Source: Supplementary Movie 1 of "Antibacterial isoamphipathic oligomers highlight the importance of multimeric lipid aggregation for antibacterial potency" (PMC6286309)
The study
The authors compare two synthetic antibacterial oligomers (oligothioetheramides), called Meta and Para. They are constitutional isomers with the same length, cationic charge and hydrophobicity, differing in how a central benzyl group is substituted. The authors ask how each interacts with bacterial membranes.

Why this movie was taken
It shows the Meta oligomer, at 5 µM, placed onto an artificial membrane. There are no cells: the sample is a flat supported lipid bilayer on poly-L-lysine-coated glass, with a lipid mix imitating the Staphylococcus aureus membrane (neutral lipids, cardiolipin and phosphatidylglycerol), at room temperature. The lipids carry a small amount of the fluorescent label octadecyl rhodamine (R18), so grey-level brightness reports labelled lipid; the oligomer itself is not labelled. Single panel, time-lapse fluorescence microscopy, 20x objective. Scratches were made in such bilayers to help find focus. The clock at upper left gives oligomer exposure time in minutes:seconds; the first frame has no clock and the last reads 05:48. Frame interval not stated. Scale bar 100 µm.

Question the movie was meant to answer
What, if anything, happens to the labelled lipid bilayer during exposure to the Meta oligomer, when, and where?

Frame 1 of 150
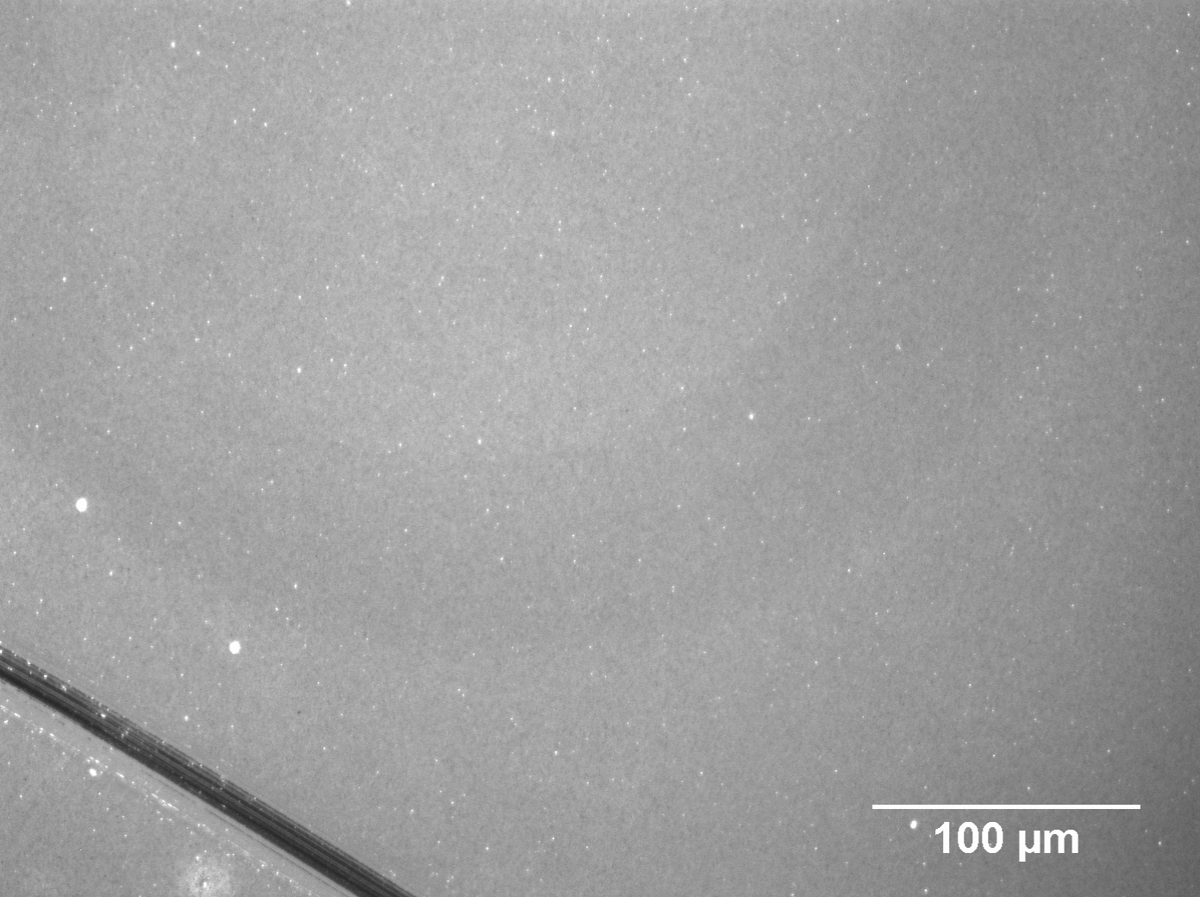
The system is a single flat lipid bilayer on poly-L-lysine-coated glass, a cell-free stand-in for the *S. aureus* plasma membrane. Cardiolipin and phosphatidylglycerol give it negative charge, which should hold it to the polycationic coating below and attract the cationic Meta oligomer from solution above. In bacteria, such a membrane is the permeability barrier; here there is no wall, metabolism or membrane potential, so any response must come from lipid-oligomer physics: insertion, thinning, pore formation, lipid clustering, or removal of lipid from the support. Because only R18-labelled lipid is visible, the oligomer's binding must be inferred, and pores of nanometre size would go unseen.

At present the bilayer looks intact. R18 signal is nearly even across the field, with no large holes or lipid-rich domains away from the scratch; the gentle shading is probably uneven illumination. Scattered bright puncta, and two larger spots near the scratch, are probably unfused vesicles or lipid aggregates. The scratch is a dark, striated band where lipid has been largely stripped away, with bright fragments alongside that are probably displaced lipid. It gives a reference for lipid loss and exposes free bilayer edges, a possible weak point. With no clock, this frame probably precedes exposure and serves as the baseline; one still cannot show whether the lipids are mobile.

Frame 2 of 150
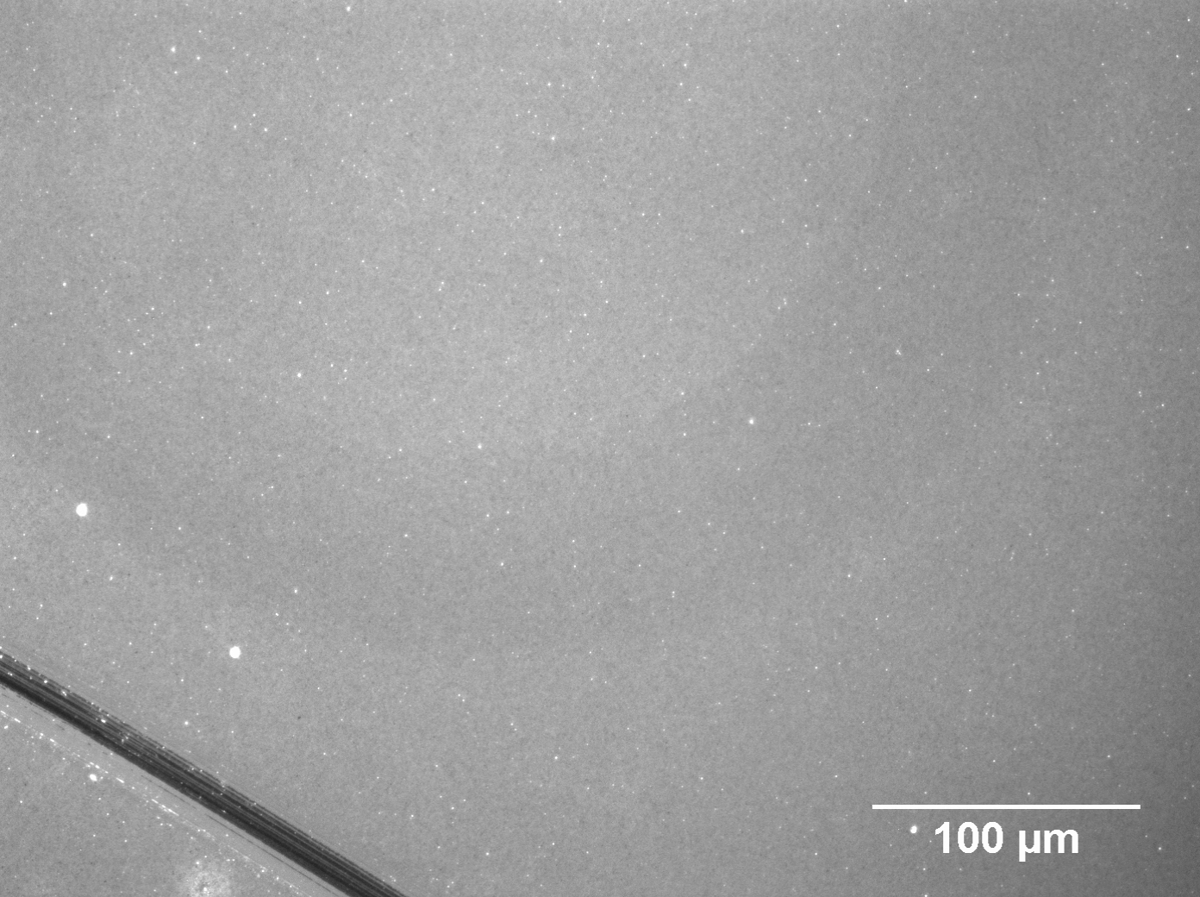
The bilayer has not visibly responded: R18-labelled lipid remains continuous and nearly even, with no new holes, bright domains or protrusions, either in the open membrane or along the free edges of the scratch. The scratch keeps its striations and sharp borders, so lipid is neither visibly retreating from the cut edge nor spreading back over the bare support. The two large lipid deposits and the brighter puncta keep their positions relative to the scratch; everything moves together by a couple of micrometres, which is sample drift rather than lipid flow. A few faint puncta differ, but focus or noise could explain that.

There is still no exposure clock, so this may be a second baseline view or a moment just around oligomer addition. The stable image rules out gross lipid loss so far, but not binding of unlabelled Meta or nanometre-scale defects.

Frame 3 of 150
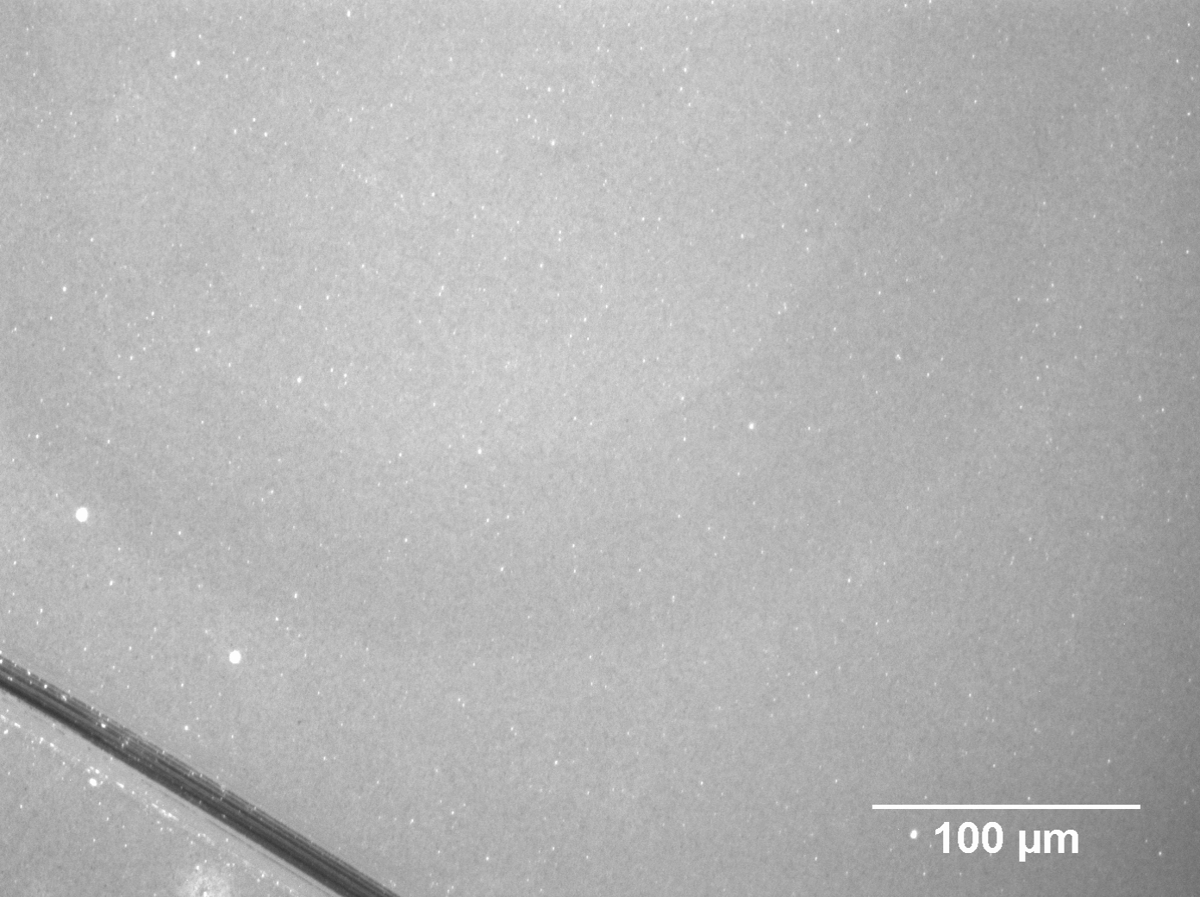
The bilayer still shows no structural response: R18-labelled lipid stays continuous, the cut edges neither retreat nor spread, and the large lipid deposits beside the scratch keep their size and spacing. What differs is a modest brightening of the whole field at once. R18 can brighten when crowded dye molecules move apart (dequenching), so dilution or rearrangement of lipid is conceivable. However, the stripped scratch also looks lighter, and it holds little lipid to dequench. A change in illumination, camera settings or background light from the solution is therefore more likely than added lipid or an oligomer effect.

The lipid puncta look slightly stretched along the direction of a small shift shared by the whole sample, so they probably moved with the stage during the exposure. Handling around oligomer addition could cause this, but no clock is shown yet. One brighter frame cannot establish a membrane response.

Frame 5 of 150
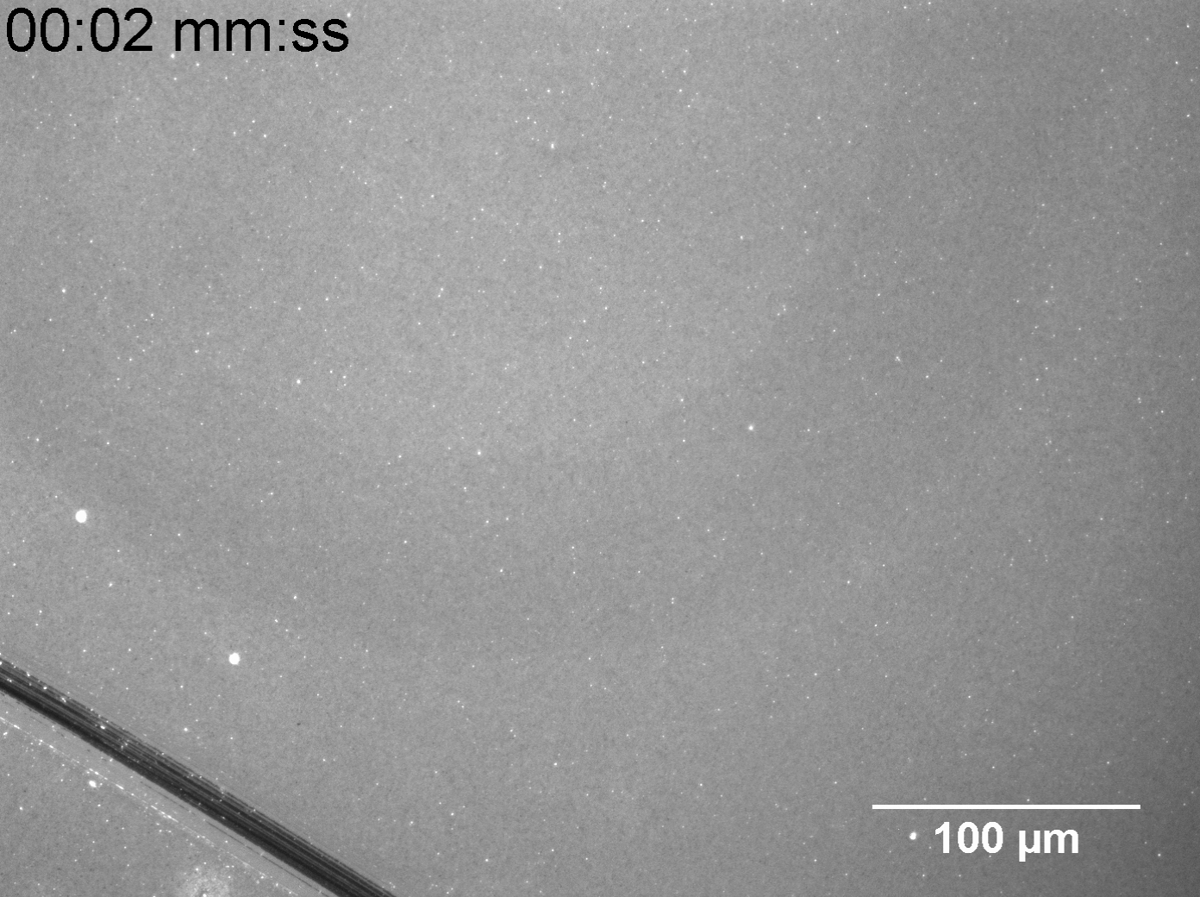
Oligomer exposure has now begun: the clock reads 00:02, and the bilayer shows no structural response to Meta. R18-labelled lipid remains continuous, without holes, domains or protrusions, and the lipid borders of the scratch and the large deposits beside it are unchanged. Such an early lack of response is expected if delivery limits the reaction. By diffusion alone, a small oligomer would cover only tens of micrometres in two seconds, so little may have reached the surface unless mixing carried it there. Electrostatic binding could already be under way, but unlabelled Meta would not show.

The whole field dims, including the stripped scratch, reversing the earlier brightening. Lipid loss or R18 quenching should act mainly where lipid is present, so changing illumination, camera settings or background light is more likely. The brightening also preceded the exposure clock's zero, which further weakens the dequenching idea. The first three frames can therefore serve as the structural baseline, but not as a steady intensity baseline.

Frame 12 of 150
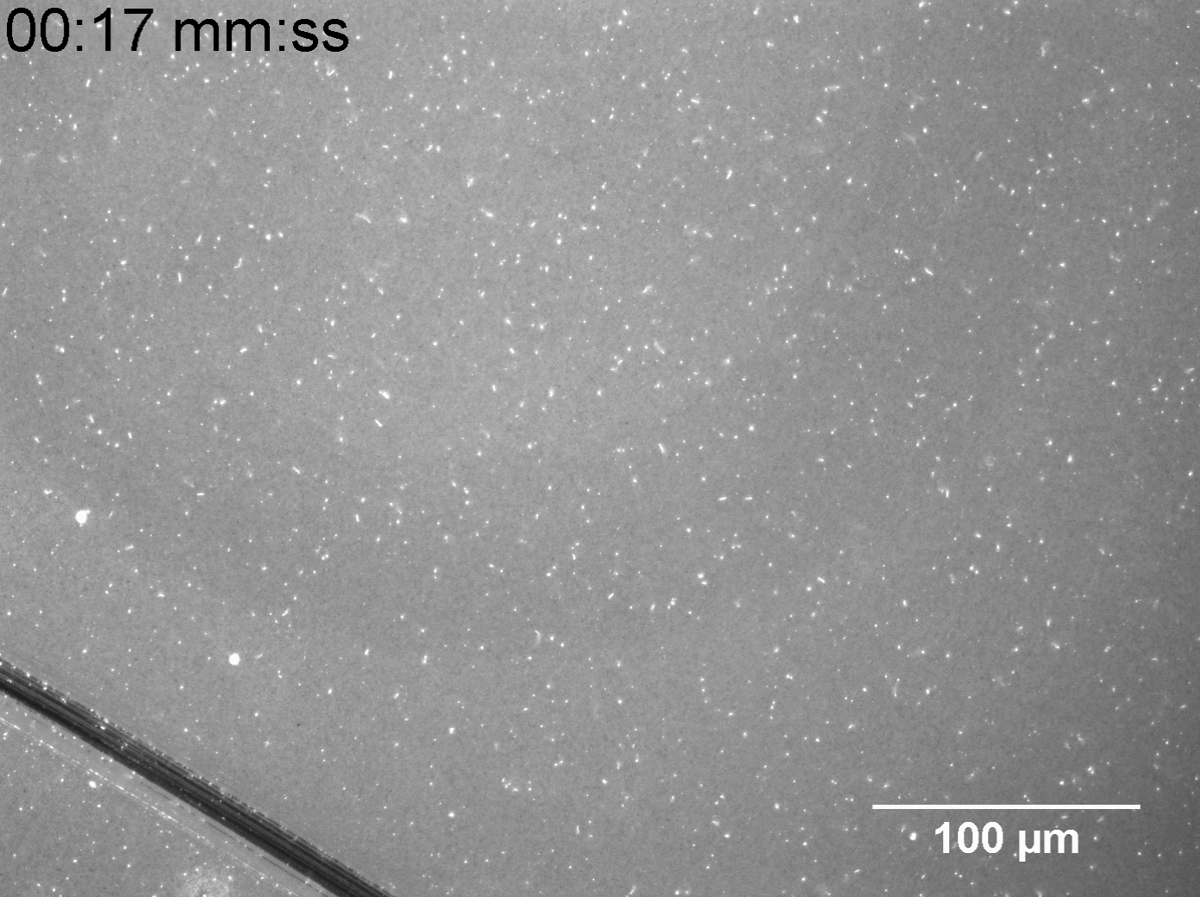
The bilayer is now responding to Meta: lipid is gathering into many small structures that probably protrude from the sheet. R18-rich puncta first multiply at 00:04 and reach about six times their baseline number by 00:10, brightening in place across the open membrane. By 00:17 a minority, roughly one in seven, have lengthened into rods a few micrometres long. Their varied orientations rule out stage motion, and the blur of some suggests they extend out of focus or sway in solution.

Meta probably binds the anionic lipids and inserts into the upper leaflet, expanding it relative to the lower one. A sheet pinned to its support cannot easily spread, so the excess area may buckle into buds and tubules; in other work, short cationic peptides (temporins B and L) also raise tubular protrusions from supported bilayers (PMC8537239). Lipid-oligomer aggregates or settling vesicles remain possible, but growth at fixed sites fits protrusion better.

The response does not spread from the scratch, so free edges are not required; protrusions are in fact sparsest within about 25 µm of it. One large lipid deposit also sprouts a projection, while the other stays round. The surrounding bilayer remains continuous, without visible holes, so this is remodelling rather than gross lipid removal.

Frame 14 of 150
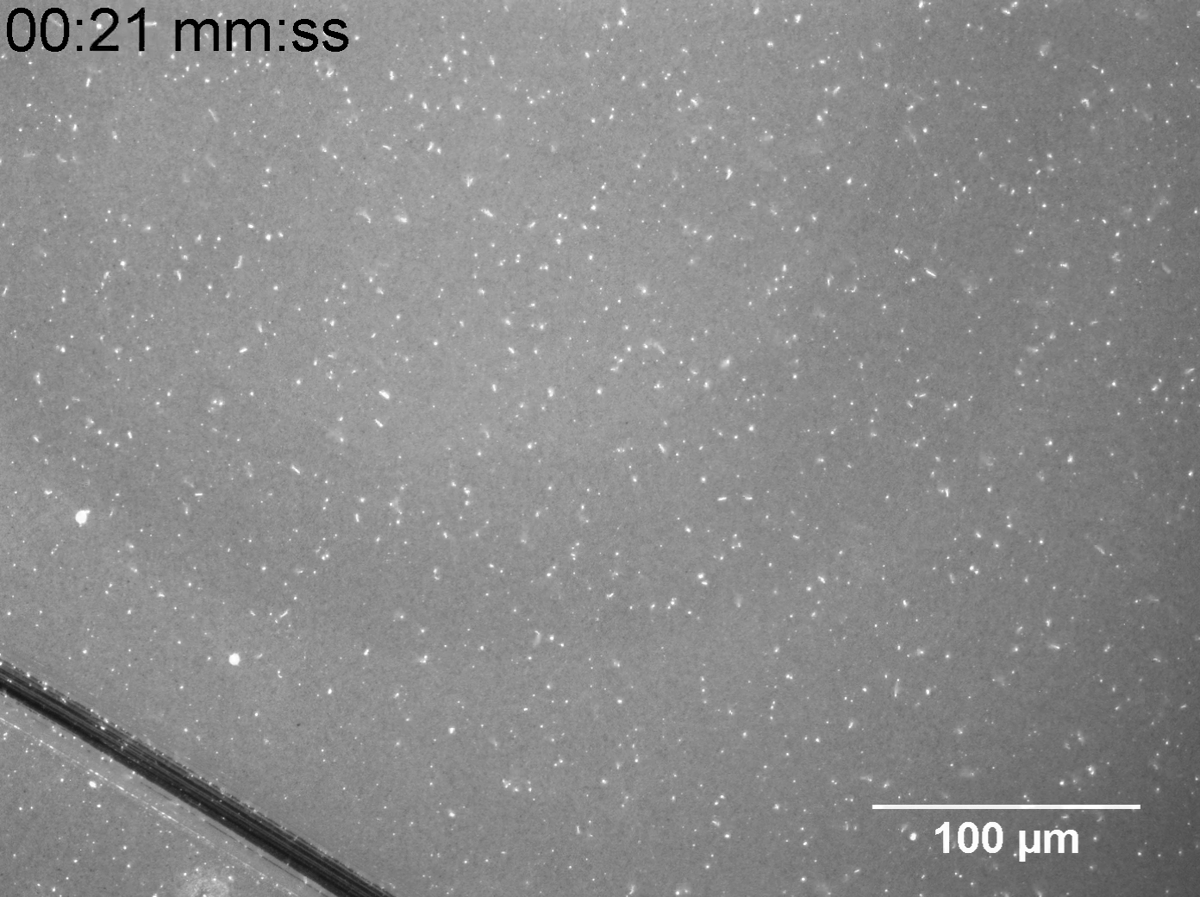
The lipid protrusions now flex and reorient while staying rooted where they formed, which strengthens the case for flexible tubules attached to the bilayer. Between 00:17 and 00:21, one of the longer R18-rich rods bends into a curve at its site, another shortens into a compact spot, and a few small puncta spread into faint, blurred smears. Thermal motion of a thin membrane tube in and out of focus could produce all three, so apparent shortening need not mean retraction. Freely floating aggregates should drift away over these four seconds, and most do not. Other rods hold the same straight orientation, so they are probably shorter, stiffer or lying against the sheet.

Initiation is slower than during the first ten seconds: the number of structures rises by only about 5%, while their R18 signal and the number of rods each rise by roughly a third. Lipid is therefore going mainly into protrusions that already exist, probably as continued Meta insertion feeds extra area into established sites. The surrounding bilayer and scratch edges remain continuous, with no visible holes.

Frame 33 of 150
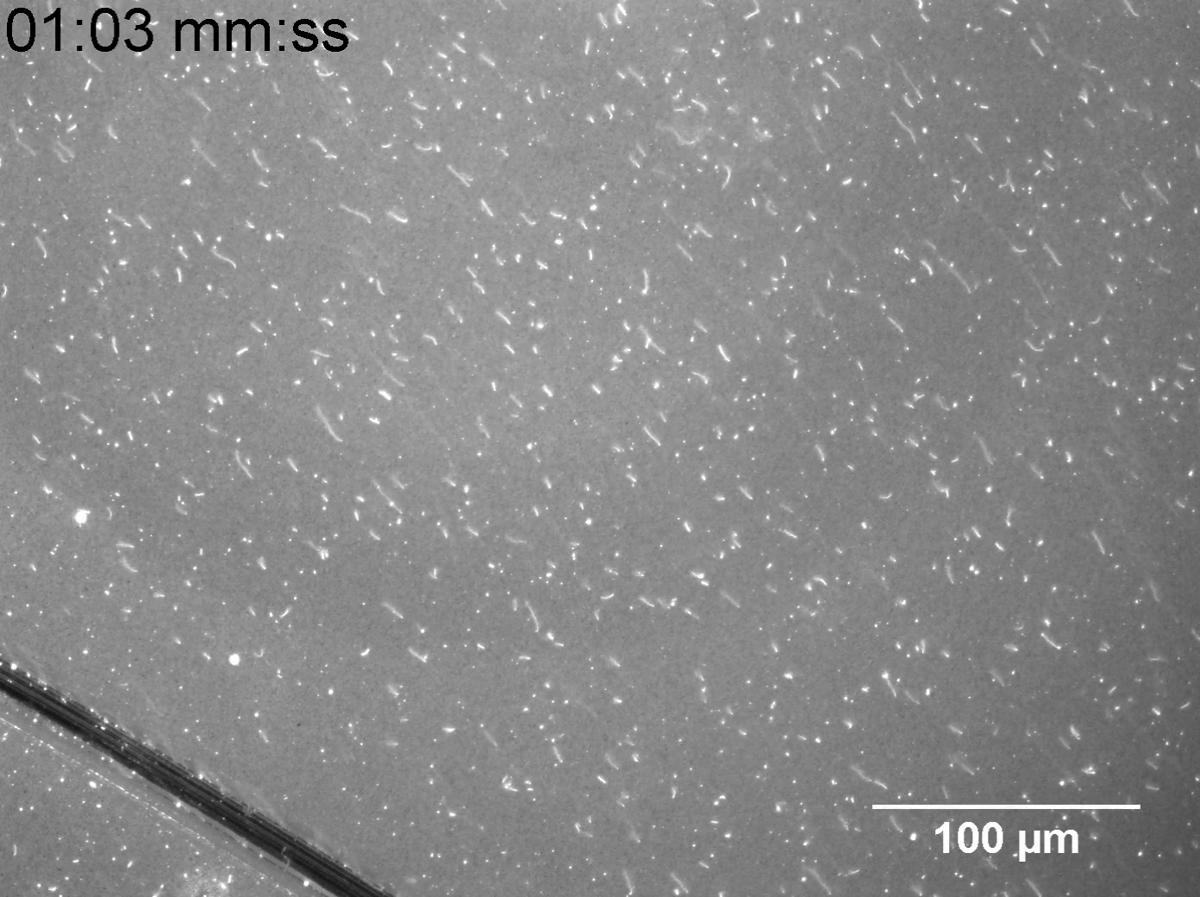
The bilayer keeps feeding lipid into its protrusions, and their total length roughly doubles between 00:21 and 01:03. Rods and spots of a few micrometres have become R18-rich tubules, the longest roughly 15 µm. Growth is steady through the interval, as established tubules lengthen and more spots become rods, although numerous short ones remain.

From about 00:34 to 00:50 the longer tubules swing toward a shared direction while the deposits and many puncta stay compact and in place, which rules out stage motion. Flow in the solution probably pulls them over like tethered streamers, and may also help draw lipid out. By 01:03 several curve or depart from that direction, perhaps because the flow is weakening or shifting.

From about 00:34 the scratch's free edge facing the open field also sends blurred, R18-labelled wisps over the sheet, so the cut edge is now giving off lipid of its own.

If the tubules are thin, their total area is only about a percent of the sheet, so modest leaflet expansion by Meta could supply it. That fits the still continuous bilayer, with no visible holes or retreat at the scratch.

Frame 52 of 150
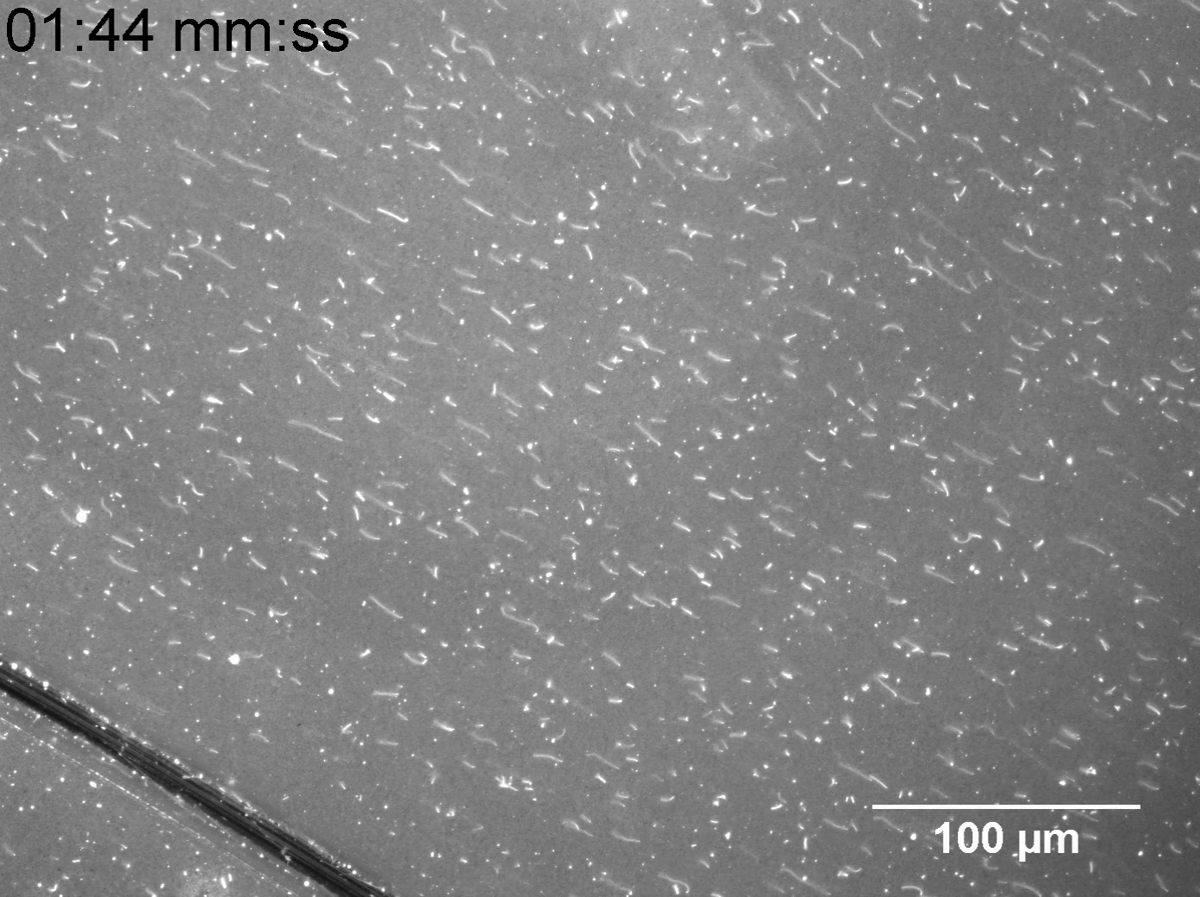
The bilayer is still exporting area into tubules, at least as fast as before: their total length rises by about three quarters in these 41 seconds. Established tubules typically lengthen by about a third, several now reach about 20 µm, and more short spots have become visible rods. Neither the supply of oligomer nor the lipid it can displace therefore seems limiting yet, though flow could also stretch tubules that already exist.

The tubules keep their attachment points while their shared direction turns gradually, by about 20 degrees from 01:03 to 01:31. The scratch and large deposits do not rotate with them, so the current over the bilayer has probably shifted. This supports tethered, flexible tubes, and suggests the departures at 01:03 were the start of that turn. A few remain hooked.

Bright beads gather along the scratch while the strip of sheet just beyond its edge, on the open-field side, loses about a tenth of its R18 signal relative to the open membrane. Lipid is probably leaving that margin for the beads, without the edge visibly retreating. Far from the scratch, a diffuse, R18-bright patch with a darker flank emerges and is clear by 01:37; it could be lifting membrane or out-of-focus lipid above the sheet. Elsewhere the bilayer remains continuous.

